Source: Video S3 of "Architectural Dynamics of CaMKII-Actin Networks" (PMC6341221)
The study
The authors use purified proteins and cell-free light and electron microscopy to study how the kinase CaMKII interacts with actin, as single molecules and in filament networks, and how calcium-calmodulin, crowding and myosin motors act on these.

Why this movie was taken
It is part of the single-molecule tests of CaMKII with monomeric actin (G-actin), where each attachment can only be to one actin. There are no cells. Cy3-labelled G-actin (red) is held on glass by an actin antibody, and GFP-tagged rat CaMKII beta (green) is perfused over it. Dual-colour total internal reflection fluorescence (TIRF) excites mainly a thin layer next to the glass. Left panel, labelled "CaMKII-control": no calcium-calmodulin. Right panel, labelled "+Ca++:calmodulin": the same assay with calcium-calmodulin present. The printed clock runs from 0 to 10 s over 201 frames, about 0.05 s apart. Scale bars 10 µm.

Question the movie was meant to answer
How does GFP-CaMKII behave near immobilised G-actin, and does it differ when calcium-calmodulin is present?

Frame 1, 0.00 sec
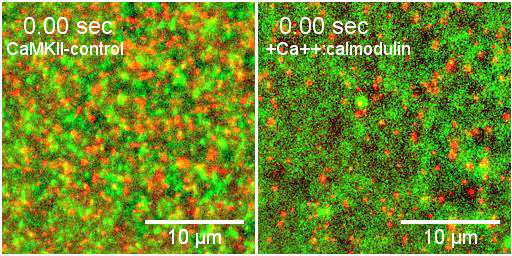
The system is a purified binding pair. CaMKII beta assembles into a holoenzyme, typically of twelve subunits, with kinase domains arrayed around a central hub. In other work, its regulatory and linker regions hold actin when the kinase is inactive; calcium-calmodulin binds an overlapping regulatory segment, activates the kinase and weakens the actin attachment. In dendritic spines this is thought to let a calcium signal loosen the actin scaffold. Several subunits could grip a filament at once, but an isolated actin monomer offers only one partner, so the assay probes how long a single attachment lasts and whether calcium-calmodulin prevents it.

Without calcium-calmodulin, GFP-CaMKII is already concentrated in many discrete patches near the glass, some overlapping Cy3-actin and others lying between the actin spots. With calcium-calmodulin, the kinase forms mostly a diffuse, grainy haze, as expected of molecules moving freely in solution; most actin spots carry no distinct GFP signal, though a few overlap and a rare bright kinase spot, perhaps a cluster or surface-stuck protein, stands out. That fits weakened binding, but actin is also sparser here and the panels' contrast may differ. One frame cannot separate bound kinase from molecules passing by; persistence over time must.

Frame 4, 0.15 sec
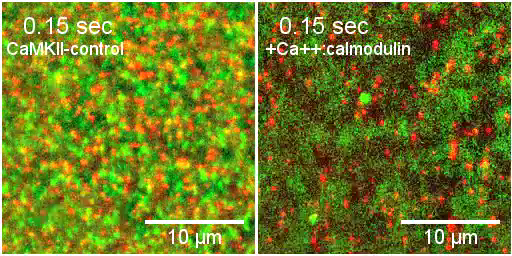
Without calcium-calmodulin, much of the CaMKII stays put: the pattern of GFP patches at 0.15 s still correlates at about 0.7 with that at 0.00 s, while single patches brighten or fade. A free holoenzyme should diffuse a micrometre or more in one frame and blur out, so this persistence suggests molecules held at the surface. Patches lying between actin spots may be kinase on unlabelled or dim actin, or on the glass itself.

With calcium-calmodulin, the Cy3-actin picture is unchanged, but the kinase haze is almost completely rearranged from one frame to the next (correlation about 0.1) and most actin spots gain no lasting GFP partner, as expected if activated kinase mostly passes by. Its GFP also dims across the whole panel, by about a third between 0.05 and 0.20 s. The drop is not confined to actin, so it is not evidence of release; its cause is not shown.

The bright kinase particles are not fully stuck: the lower one shifts about 1 µm, mostly in the first step, and becomes more compact, then stays nearly still. It is probably an aggregate drifting in the layer near the glass.

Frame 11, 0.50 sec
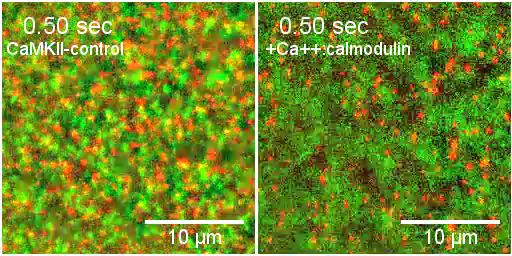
With calcium-calmodulin, the large kinase particles leave the thin layer near the glass, so they were not anchored to actin. The upper one stays distinct to 0.25 s and spreads and fades by 0.30 s; the lower one shifts and dims but is still compact at 0.35 s, and neither is visible at 0.40 s. Both wander before they are lost, at very roughly 0.3 to 0.6 µm²/s, more than tenfold slower than the 10 µm²/s estimated for a free CaMKII beta holoenzyme even in cytoplasm (PMC4968397). That suggests large aggregates diffusing up out of the TIRF field, more than bleaching in place.

The kinase haze brightens again across the whole panel from 0.25 s, before the particles have gone. The rise is not confined to actin, so it does not show new binding. Its patches change between frames while the Cy3 spots do not. A few actin spots overlap GFP for a frame or so, as expected of chance passage or very brief encounters.

Without calcium-calmodulin, many GFP patches hold their places across 0.35 s while others flicker or appear, which extends the case for surface-held kinase, though whether actin or glass holds each one remains open.

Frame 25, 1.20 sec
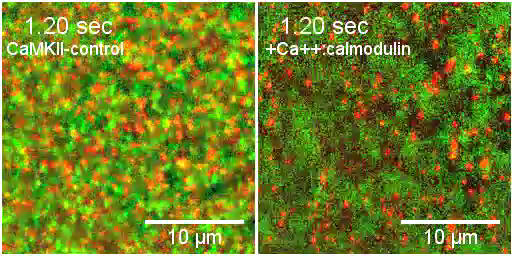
With calcium-calmodulin, CaMKII still moves past the immobilised actin rather than accumulating on it. Around 0.85 to 0.95 s a diffuse kinase cloud, 2 to 3 µm across, brightens beside an elongated actin cluster, and part of that cluster briefly overlaps GFP. By 1.10 s the cloud has dispersed and the cluster is again mostly Cy3 alone. The cloud is probably a kinase aggregate or a dense group of holoenzymes passing through the TIRF layer, and the brief overlap could be chance rather than binding. A few other actin spots overlap GFP now and then, so short contacts are not excluded.

Without calcium-calmodulin, the surface stays crowded with discrete kinase patches, but they turn over: by 1.20 s the patch pattern keeps only about a third of its likeness to 0.50 s. Kinase is therefore probably held for some tenths of a second, released and replaced from solution, with bleaching a possible contributor. The control image at 1.00 s duplicates the one at 0.00 s, so patches that seem to return then are not rebinding.

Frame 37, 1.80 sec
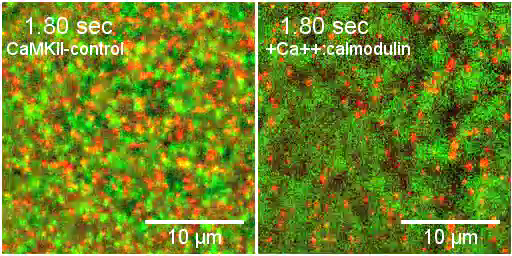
With calcium-calmodulin, CaMKII keeps moving past the anchored actin without building up on it. Kinase-rich patches a few micrometres wide form and disperse within about 0.1 s. One brightens beside the elongated actin cluster at 1.30 s, is gone from there by 1.40 s, and GFP rises around the same cluster again by 1.80 s, while the actin itself stays put. Some actin spots gain and lose GFP overlap between frames. Much of this overlap seems to follow the surrounding haze, which suggests passing kinase more than specific capture, although attachments lasting a frame or two could look the same. The patches probably reflect uneven concentrations of freely diffusing kinase, with compression exaggerating their edges.

Without calcium-calmodulin, the surface remains densely occupied. Individual kinase patches brighten, fade and are replaced, yet overall coverage shows no clear rise or fall, consistent with attachment and release being roughly balanced. Some actin sites overlap GFP at both ends of the 0.6 s, but one long stay cannot be told from rebinding.

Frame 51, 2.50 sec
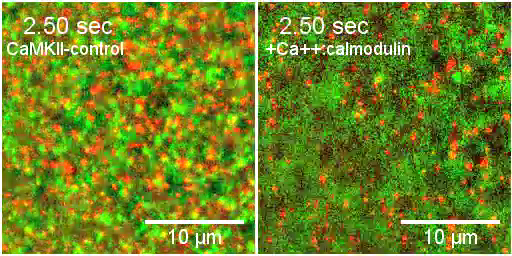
With calcium-calmodulin, CaMKII still passes over the anchored actin in brief visits, now including compact particles as well as the haze. One particle appears beside a small actin group at 1.95 s and can be followed almost without a break to 2.50 s. It stays close for the first quarter second, dims at 2.25 s, then drifts about 1 µm onto the group and partly overlaps it by 2.50 s. This looks like one aggregate bobbing in the TIRF layer, and its wandering argues against firm attachment to one actin. Another compact particle drifts in from about 2.40 s and sits beside a neighbouring actin cluster at 2.50 s, without covering it. The elongated cluster shows only weak, variable GFP overlap, so its earlier overlap did not lead to lasting capture.

Without calcium-calmodulin, kinase coverage stays dense while individual patches change, so attachment and release continue.

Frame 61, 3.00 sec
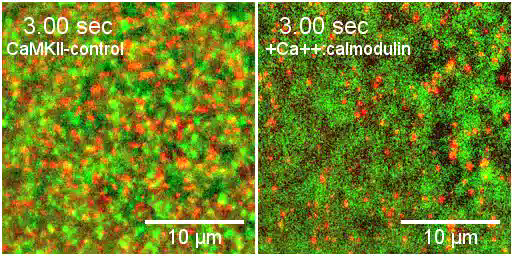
With calcium-calmodulin, CaMKII still visits the anchored actin without staying. The compact kinase particle beside the upper actin cluster lingers within about half a micrometre from 2.50 to 2.70 s, is weak at 2.75 s, and by 2.80 to 2.85 s has become a broader kinase patch drifting away along the cluster. A patch about 2.5 µm away at 2.90 s could be the same material or a separate arrival. It lay next to the actin rather than over it and kept moving, so it is best read as a slowly diffusing aggregate.

The elongated actin cluster gives another short encounter: GFP overlaps it strongly at 2.60 s, lies over and alongside it at 2.65 to 2.70 s, and is largely gone by 2.75 s, leaving Cy3-actin alone. Even several neighbouring actins therefore do not visibly retain the kinase for long.

Without calcium-calmodulin, kinase patches exchange while coverage stays dense. The abrupt change in grain at 3.00 s is a compression refresh, not faster turnover.

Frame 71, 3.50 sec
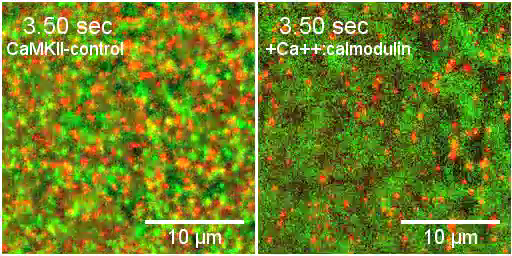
With calcium-calmodulin, CaMKII continues to sample the anchored actin without accumulating on it. A compact kinase patch about 1.5 µm across appears roughly 2 µm from the upper actin cluster at 3.10 s and is gone by 3.15 s. Another lies against that cluster and partly over it at 3.35 s. Only small overlaps remain at 3.40 s, and by 3.50 s the cluster is mostly Cy3 alone, with just diffuse kinase beside it. This fits passing material, although a contact lasting a frame or two would look the same.

One actin spot about 3 µm from the lower end of the elongated cluster differs slightly: its GFP overlap is clear at 3.00 to 3.05 s, weaker by 3.15 s, strong at 3.25 s, weak at 3.30 s, strong again at 3.35 to 3.45 s and weaker by 3.50 s. Changes this abrupt, within one 0.05 s step, look more like a fluctuating local haze than one kinase held in place, though very fast rebinding is not excluded.

Without calcium-calmodulin, kinase patches keep exchanging while coverage stays dense, with no clear net gain or loss.

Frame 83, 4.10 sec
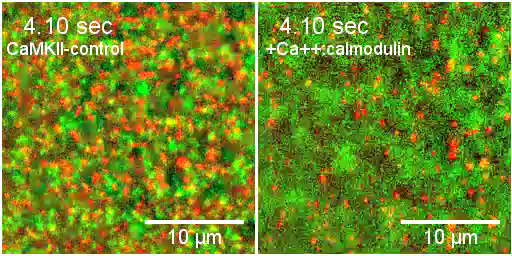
With calcium-calmodulin, CaMKII keeps making brief visits, and GFP overlap comes and goes at two actin sites. The upper cluster's brightest spot is mostly Cy3 alone at 3.70 and 3.80 s. A kinase patch appears against it at 3.90 s and the spot overlaps GFP, clearly so at 4.00 s; it is mostly Cy3 alone again at 4.05 s and overlaps once more at 4.10 s. An actin spot about 3 µm from the lower end of the elongated cluster has little GFP at 3.70 to 3.80 s, overlaps most strongly at 4.00 s and less at 4.10 s. Overlap that breaks off within one frame does not show an attachment lasting 0.1 to 0.2 s. The haze around both sites rises too, and compression redraws the panel at 4.00 s. The elongated cluster still retains little kinase, and a broad patch at 4.10 s lies where there is little actin, so local kinase density need not follow actin.

Without calcium-calmodulin, kinase patches keep exchanging at dense coverage, with no clear net change.

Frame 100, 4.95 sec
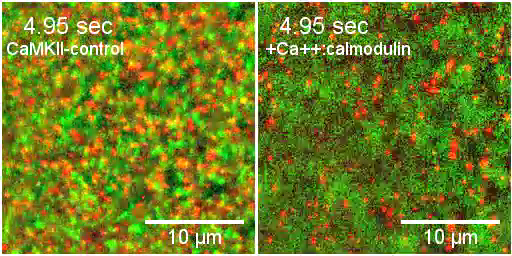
With calcium-calmodulin, CaMKII still meets the anchored actin only in passing. The broad kinase patch seen at 4.10 s has dispersed by 4.25 s, as expected of material passing through the TIRF layer. The elongated actin cluster overlaps GFP at 4.25 s, is mostly Cy3 alone at 4.40 s, overlaps again at 4.80 s and is largely bare by 4.95 s. Actins beside the upper cluster's brightest spot likewise lose clear overlap between 4.80 and 4.95 s. Kinase therefore returns to the same actins without staying, most simply by chance passage, with very brief binding not excluded.

The actin spot about 3 µm from the elongated cluster overlaps GFP more often than the others, most strongly around 4.35 s. Its GFP runs somewhat above its surroundings, but so does that of places with no actin nearby, so this excess does not by itself show binding.

Without calcium-calmodulin, kinase patches exchange at dense coverage, with no clear net change; one bright patch at 4.10 s is no longer distinct at 4.25 s.

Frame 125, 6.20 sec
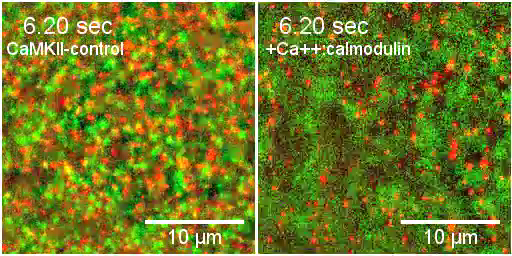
With calcium-calmodulin, CaMKII still visits the anchored actin without accumulating. A kinase patch about 2 µm across lies against the upper end of the elongated actin cluster at 5.60 s, and the cluster overlaps GFP. By 5.80 s the patch has gone and the actin is mostly Cy3 alone, so the overlap again depends on passing kinase. Another compact patch lies near the upper cluster at 5.70 s without covering it.

Within the upper cluster, neighbouring actins take turns. Its lower part overlaps GFP at 5.60 s while the brightest spot does not; at 6.00 s this reverses. The brightest spot loses much of its overlap by 6.05 s but shows some again at 6.20 s, when the lower part is bare. Such local differences fit uneven passing haze or very brief contacts, though compression redraws the panel at 6.00 s.

The actin spot about 3 µm from the elongated cluster is mostly Cy3 alone at 5.35 to 5.40 s, overlaps GFP at 5.50 s, loses it at 5.75 s and overlaps at 5.80 to 6.00 s, so no single lasting attachment holds kinase there.

Without calcium-calmodulin, individual kinase patches change while coverage stays dense.

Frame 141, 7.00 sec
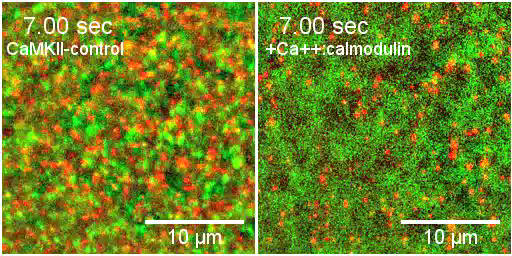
Without calcium-calmodulin, the surface appears to hold some CaMKII for several tenths of a second before releasing it. An elongated kinase patch below the middle of the field is in place at 6.20 s, thins at one end by about 6.50 s, keeps its other end to about 6.70 s and has nearly gone by 7.00 s. Its length and its stepwise loss suggest several neighbouring holoenzymes leaving separately, so this is not a single-molecule dwell time. Surrounding sites keep exchanging kinase while coverage stays dense.

With calcium-calmodulin, overlaps look briefer. The elongated actin cluster overlaps GFP at 6.35 s, is mostly Cy3 alone at 6.75 s and overlaps partly again at 6.85 s. The upper cluster, mostly bare at 6.75 s, shows several overlaps at 7.00 s. The kinase haze of the whole panel is low near 6.85 s and climbs by about 30% to 7.00 s, over several frames, so it is not just the compression refresh at 7.00 s. The rise is not confined to the actins, so the new overlaps need not be recruitment.

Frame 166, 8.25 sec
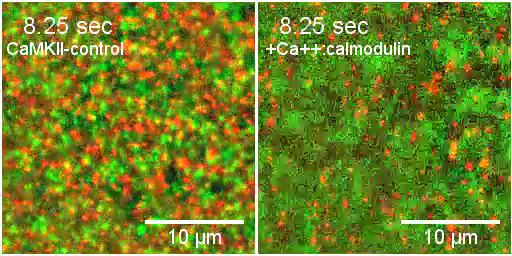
With calcium-calmodulin, CaMKII aggregates again pass through the layer near the glass without being caught by actin. Two compact, bright kinase particles, about 1.5 µm across, stand out at 7.40 s. One has been visible since 7.30 s, well away from the actin clusters; the other shows only in this frame, about 2 µm from the elongated actin cluster with no clear actin beneath it. Neither is distinct at 7.45 s, so these visits last about 0.15 s or less and probably reflect diffusion into and out of the TIRF layer. Broader patches do the same at 7.10 and 7.70 s.

Local kinase supply also does not ensure capture. At 7.20 s a broad kinase patch lies within 2 µm of the elongated cluster, which stays mostly Cy3 alone, yet the cluster overlaps GFP clearly at 8.25 s. A small actin group beside it overlaps GFP at 7.20, 7.40 and 7.60 s, less at 7.85 to 8.05 s, and again at 8.25 s, most simply recurring haze, with short binding not excluded.

Without calcium-calmodulin, several bright patches from 7.00 s no longer stand out by 8.25 s, but dense coverage persists through exchange.

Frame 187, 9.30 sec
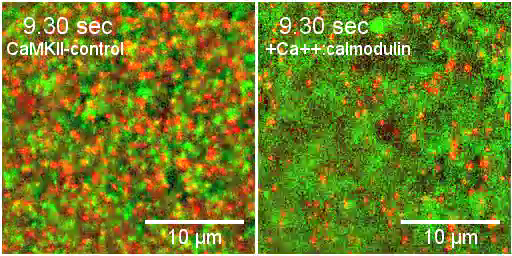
With calcium-calmodulin, large kinase assemblies roam near the glass independently of actin. One compact CaMKII particle appears in the lower field at 8.35 s and wanders about 2 µm before fading after 8.80 s. A second is visible from about 8.75 to 9.25 s, and a third, near the top, from 8.70 s and still present at 9.30 s. The last two move at very roughly 1 to 2 µm²/s, covering up to about 2 µm. None stays over an actin spot. Such slow wandering fits aggregates, since a single holoenzyme should diffuse faster and blur. It also shows that staying in the TIRF layer for half a second does not by itself mean binding.

The anchored actins show no such persistence of GFP. The lower part of the upper cluster overlaps GFP around 8.75 to 8.80 s, loses much of it by 8.85 s, overlaps again at 9.10 and 9.25 s and is mostly Cy3 alone by 9.30 s, while its brightest spot stays largely bare. This fits passing haze, with very brief contacts not excluded.

Without calcium-calmodulin, kinase patches exchange at dense coverage.

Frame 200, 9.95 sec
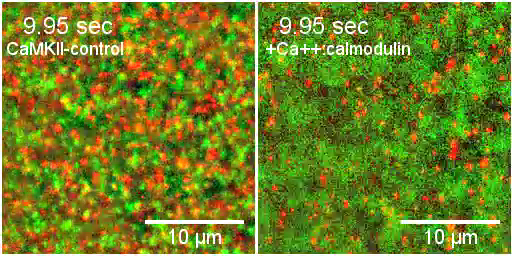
With calcium-calmodulin, activated CaMKII still meets the anchored actin without being retained. The lower part of the upper actin cluster overlaps GFP strongly at 9.50 s but not at 9.45 or 9.55 s, so that overlap lasted a single frame. The elongated cluster overlaps at 9.40 to 9.50 s, has lost it by 9.55 s and is nearly bare at 9.95 s, despite kinase patches beside it at 9.85 s. The wandering particle near the top has gone by 9.40 s, supporting a mobile aggregate.

Without calcium-calmodulin, kinase patches exchange while coverage stays dense. Over the whole movie the control's GFP has faded steadily by about 15% while its patches keep their contrast, perhaps bleaching of kinase near the surface; with calcium-calmodulin there is no steady loss.

Over 10 s, control patches take about half a second to lose half their pattern, whereas the calcium-calmodulin haze is new in almost every frame. That fits a weakened hold, but in neither panel is GFP brighter, or longer-lived, on labelled actin than elsewhere. The Cy3 spots neither blink nor bleach and may be a still map, so what holds the control kinase is not shown.

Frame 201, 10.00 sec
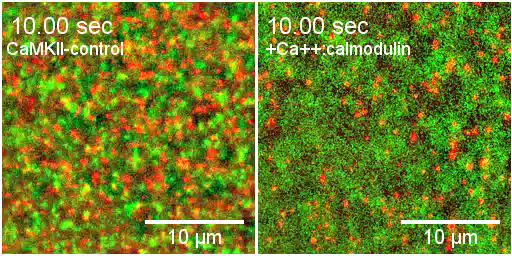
With calcium-calmodulin, the GFP overlapping the anchored actins changes within a single 0.05 s step, while the Cy3 picture does not. In the upper cluster, the brightest spot goes from mostly Cy3 alone to clear GFP overlap, while in the lower part one edge loses overlap and the rest gains a little. A broad kinase patch about 3 µm from the brightest spot largely disperses, and the elongated cluster remains mostly bare. Opposite changes on neighbouring actins fit uneven passing kinase or very brief contacts better than lasting capture, but the whole panel is redrawn at 10.00 s, so one step cannot prove binding or release.

Without calcium-calmodulin, many kinase patches keep their places across the same step (pattern correlation about 0.8, against under 0.1 with calcium-calmodulin) and coverage stays dense, although this panel is redrawn too. That again suggests longer surface holding. Because the patches do not favour labelled actin, the holding may be by glass, antibody or unlabelled actin, so the comparison fits weaker binding with calcium-calmodulin without showing it.

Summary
CaMKII beta is a holoenzyme of about twelve subunits. In other work, its regulatory and linker regions hold actin until calcium-calmodulin binds an overlapping segment, and its affinity for a single actin is weak, about 2.4 µM for G-actin (PMC4968397). Here each isolated actin offers one partner, so any hold should depend on one weak attachment.

Without calcium-calmodulin, kinase patches densely occupy the surface from 0.00 to 10.00 s. The patch pattern loses half its likeness to itself in about 0.45 s and keeps only about a quarter after 1 s, so kinase is held for tenths of a second and replaced. Patch contrast is steady, but overall GFP fades by about 15%, perhaps through bleaching.

With calcium-calmodulin, the kinase is mostly a haze that is new within one or two frames (0.05 to 0.10 s). Actin sites overlap GFP for a frame or a few (elongated cluster at 2.60 to 2.70, 4.25, 5.60 and 9.40 to 9.50 s) and then lose it. Its overall brightness also swings by up to a third, as at 0.05 to 0.20 and 6.85 to 7.00 s, for reasons not shown. Bright particles, probably aggregates, wander and leave (0.00 to 0.35, 1.95 to 2.50, 7.30 to 7.40, 8.35 to 9.35 s).

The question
The movie answers the question partly. GFP-CaMKII clearly behaves differently: without calcium-calmodulin it lingers at the surface for about half a second, and with it the kinase passes by within a frame or two. This fits weakened binding to single actins. Binding to actin itself is not shown in either panel. GFP is no brighter on labelled actin spots than elsewhere, and lasts no longer there; the paper's companion movie with actin filaments shows strong overlap in its control by the same measure. The control kinase may sit on unlabelled actin, antibody or glass, or the two colours may not be aligned well enough. The Cy3 picture never blinks or bleaches, so it may be a still actin map. Actin is also about half as dense with calcium-calmodulin, contrast may differ, frames are compressed, and the control image at 1.00 s repeats that at 0.00 s. Dwell times on single actins cannot be read from this version.

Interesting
1. With calcium-calmodulin, compact kinase particles wander without settling on actin (0.00 to 0.35, 1.95 to 2.50, 8.35 to 9.35 s), at very roughly 0.3 to 2 µm²/s, against about 10 µm²/s estimated for a free holoenzyme in cytoplasm (PMC4968397). They are probably aggregates. CaMKII beta can self-associate with calcium-calmodulin, but the reported assay used low pH and ADP (PMC8985225). Confidence is high that they move, low on the cause, since dense control patches could hide similar ones. Test by light scattering or particle brightness with and without calcium-calmodulin.

2. Kinase patches in the control ignore the labelled actin: they are as bright and as long-lived between actin spots as on them. Confidence is high in the pattern, low in the cause. Test by omitting actin, then antibody, and by checking colour alignment with two-colour beads.

3. With calcium-calmodulin, some actins overlap GFP repeatedly, such as the spot about 3 µm from the elongated cluster, whose GFP runs above its surroundings for much of the movie. Places without clear actin show nearly as much excess, and the overlap has no memory from frame to frame, so chance haze explains it as well as rebinding. Confidence in rebinding is low. Test with raw, faster data and a kinase lacking actin binding.

